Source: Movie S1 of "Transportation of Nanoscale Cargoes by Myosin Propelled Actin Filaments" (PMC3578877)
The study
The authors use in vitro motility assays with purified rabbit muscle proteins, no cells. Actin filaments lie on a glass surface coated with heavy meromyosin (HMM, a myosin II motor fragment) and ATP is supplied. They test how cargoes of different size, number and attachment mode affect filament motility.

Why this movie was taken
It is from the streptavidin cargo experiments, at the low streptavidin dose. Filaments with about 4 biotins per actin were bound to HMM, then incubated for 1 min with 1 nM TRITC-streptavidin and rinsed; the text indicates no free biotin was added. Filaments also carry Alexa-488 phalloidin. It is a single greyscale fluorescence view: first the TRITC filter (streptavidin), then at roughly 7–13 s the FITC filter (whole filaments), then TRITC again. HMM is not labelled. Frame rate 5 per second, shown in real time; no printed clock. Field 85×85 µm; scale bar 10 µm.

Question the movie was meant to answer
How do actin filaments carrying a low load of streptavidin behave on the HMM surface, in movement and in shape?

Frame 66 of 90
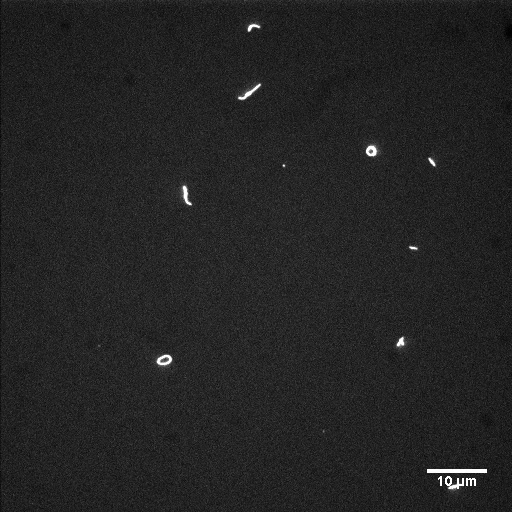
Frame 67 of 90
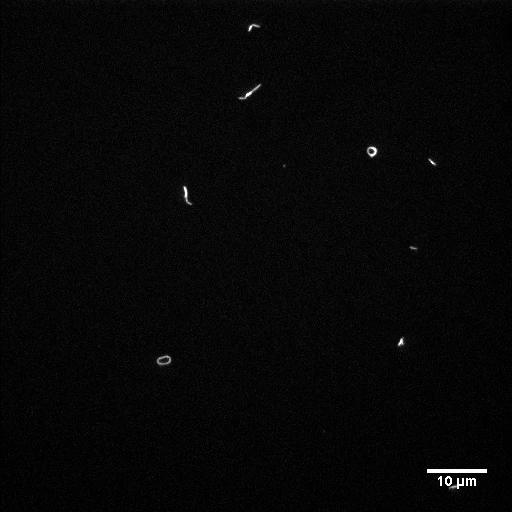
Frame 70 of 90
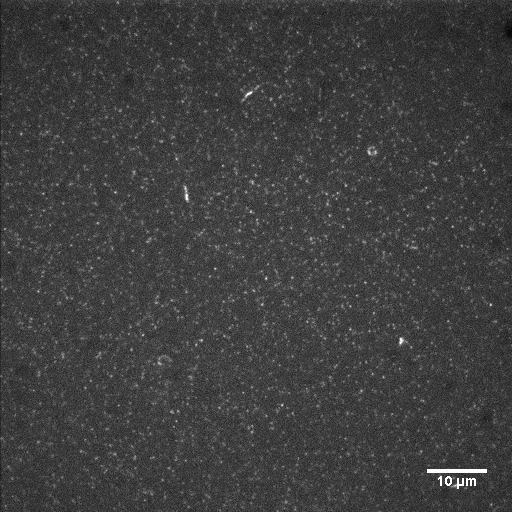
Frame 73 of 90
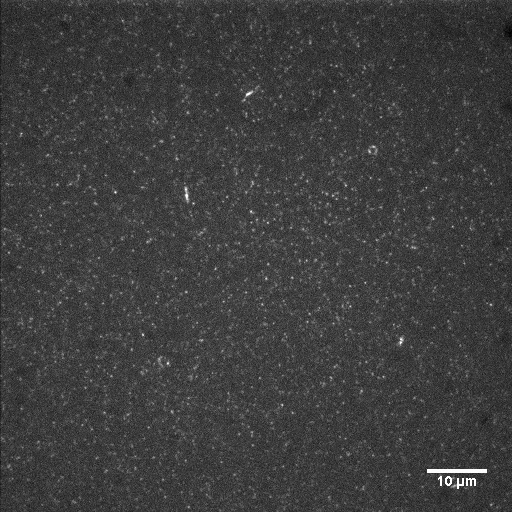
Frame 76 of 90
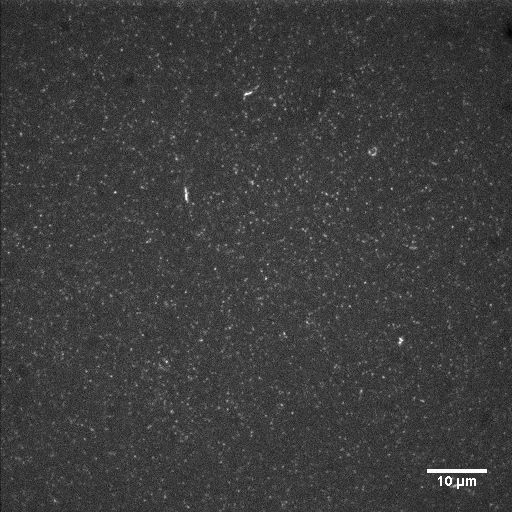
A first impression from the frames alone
A circling ring stretches, has one point held for about 2.6 s, then restarts slightly displaced. Seen: the ring elongates to about 2.5 × 1.6 µm by frame 66. Its bright streptavidin spot circles briefly at frames 70–72, then stays nearly fixed until about frame 86 while fainter label shifts. It then moves anticlockwise again, with the loop re-formed about 0.7 µm away. Inference: one part of the loop was held while motors pushed the rest, and the hold then let go. A reversible hold fits transient non-cycling heads or a weak contact better than a permanent biotin bond. The earlier stretching may be an early sign of the same catch, but label motion cannot be followed on the evenly labelled rim in FITC.

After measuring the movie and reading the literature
A spinning actin ring catches, then spins again
In one event, a tiny actin ring spinning on muscle motors stopped at its brightest label spot for about 2.6 seconds while the rest of the ring shifted round from one side of that spot to the other, and then spun again about one micrometre away.

Stated first: the test for a rigid swing about the held spot did not single it out. With the spot masked, rotation about the spot predicts the frames hardly better than no motion (0.687 against 0.672), and centres a few pixels above score higher. What caused the hold cannot be tested, because HMM is unlabelled. Everything below rests on one ring and one event.

A filament of actin closes into a ring about 2 µm wide and spins anticlockwise on a lawn of myosin fragments. Its streptavidin label is uneven, so one bright spot marks the rotation, about 48 degrees per frame.

The first reader's observation holds. In FITC the ring is nearly round until frame 62 and stretches to 2.6 x 1.6 µm by frame 66. Once the label is visible again, the spot moves for two steps and stops at frame 72. To frame 85 its steps are at most 1 px, apart from one of 2 px; by frame 87 it circles again. The hold lasts about 2.6 s. The site is dark before and after, so the spot is no surface speck, and drift is about 0.5 px.

Meanwhile the fainter label passes from the left of the spot, to below it, to its right, about 200 degrees in the sense of the free spin, with a pause and a flattened loop around frames 78-83. Turning about a fixed loop centre fits worse than no motion, and the opposite sense fits far worse. So I keep the weaker statement that the loop moved round the held spot while deforming, about 65% likely. The ring ends 1.1-1.2 µm away, not 0.7 µm, which such a passage would produce.

The cause is open. The hold lies at the brightest streptavidin spot, roughly a one-in-ten coincidence if catches are random; this mildly favours a cargo contact. A non-cycling head or a torn link remains possible. Whether the earlier stretch was a catch cannot be told.

The source paper reports spools in this movie, temporary halts, and filaments rotating about an attached quantum dot trapped loosely between motors. In Movie S4 I measure about 4.2 anticlockwise turns about a nearly fixed dot, without release; in S2 a loop deforms about a held part. Catch and release of a ring appears in 0 of these 2 movies. Stop-and-go sliding and pinned rotating filaments are in print. What remains new is the closed ring and its release: a new case of a known kind.

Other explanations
(a) A non-cycling HMM head unrelated to cargo: about 30%. For: the text does not say dead heads were removed for this movie. Against: coincidence with the label spot. Not testable here. (b) A streptavidin-biotin or other strong link that tore or lost its surface partner: about 20%; release argues against a lasting anchor but not against rupture. (c) Surface speck: rejected. (d) Label sliding round a loop whose centre stays put: disfavoured, lower prediction than no motion and the fitted centre moves; but the loop flattens at frames 78-83, so internal sliding or buckling remains possible, about 25%. (e) Whole ring simply stalled and then jumped: the no-motion score of 0.672 is close to the pivot score, but the label directions change by about 200 deg over the hold; a pause within the hold (frames 78-83) is likely. (f) Drift, focus or repeated frames: rejected. (g) The frame 63-66 stretch as an earlier catch: cannot tell; FITC rim contrast is 6% and frames 68-69 are dark.

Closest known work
Nearest: PMC3578877 (opened; the source): same assay, spools, temporary halts and rotation about a trapped cargo. Left as new: only the object (a closed streptavidin-labelled ring), the release, and the 2.6 s hold, in one event. PMC5524339 (opened by passages): pauses alternating with constant-speed sliding when 0.01% strongly binding mutant myosin is mixed with HMM; no ring or pivot in the passages read. PMC12056559 (opened by passages): simulated filaments pinned at one end rotate or beat; the pin is permanent and the filament open. PMC6494787 (opened, word search gave no match; abstract read): removal of dead heads. PMC9719553 (abstract only): microtubule pinning then bending and breaking.

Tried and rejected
First ring crop misplaced. FITC polar kymograph: rim contrast 6%, shifts mostly zero, no rotation readable; the script then failed on the second ring. First upper-right ring crop wrong, repeated correctly, but several spots per turn alias. Frame-to-frame correlation: 0.73-0.94 in the hold (frames 72-86), 0.28-0.80 and 0.46-0.52 in free spin, but the freely changing upper-right ring gave 0.67-0.92, so this measure does not by itself separate held from free rings. Leave-one-out rotation test: did not single out the spot as the centre of rotation; masking and leftover static specks favour no motion, and the best centres lie above the ring, so it weakens the rigid-pivot reading without giving a better one. Literature searches for spool pinning and pivoting rings gave no closer case.

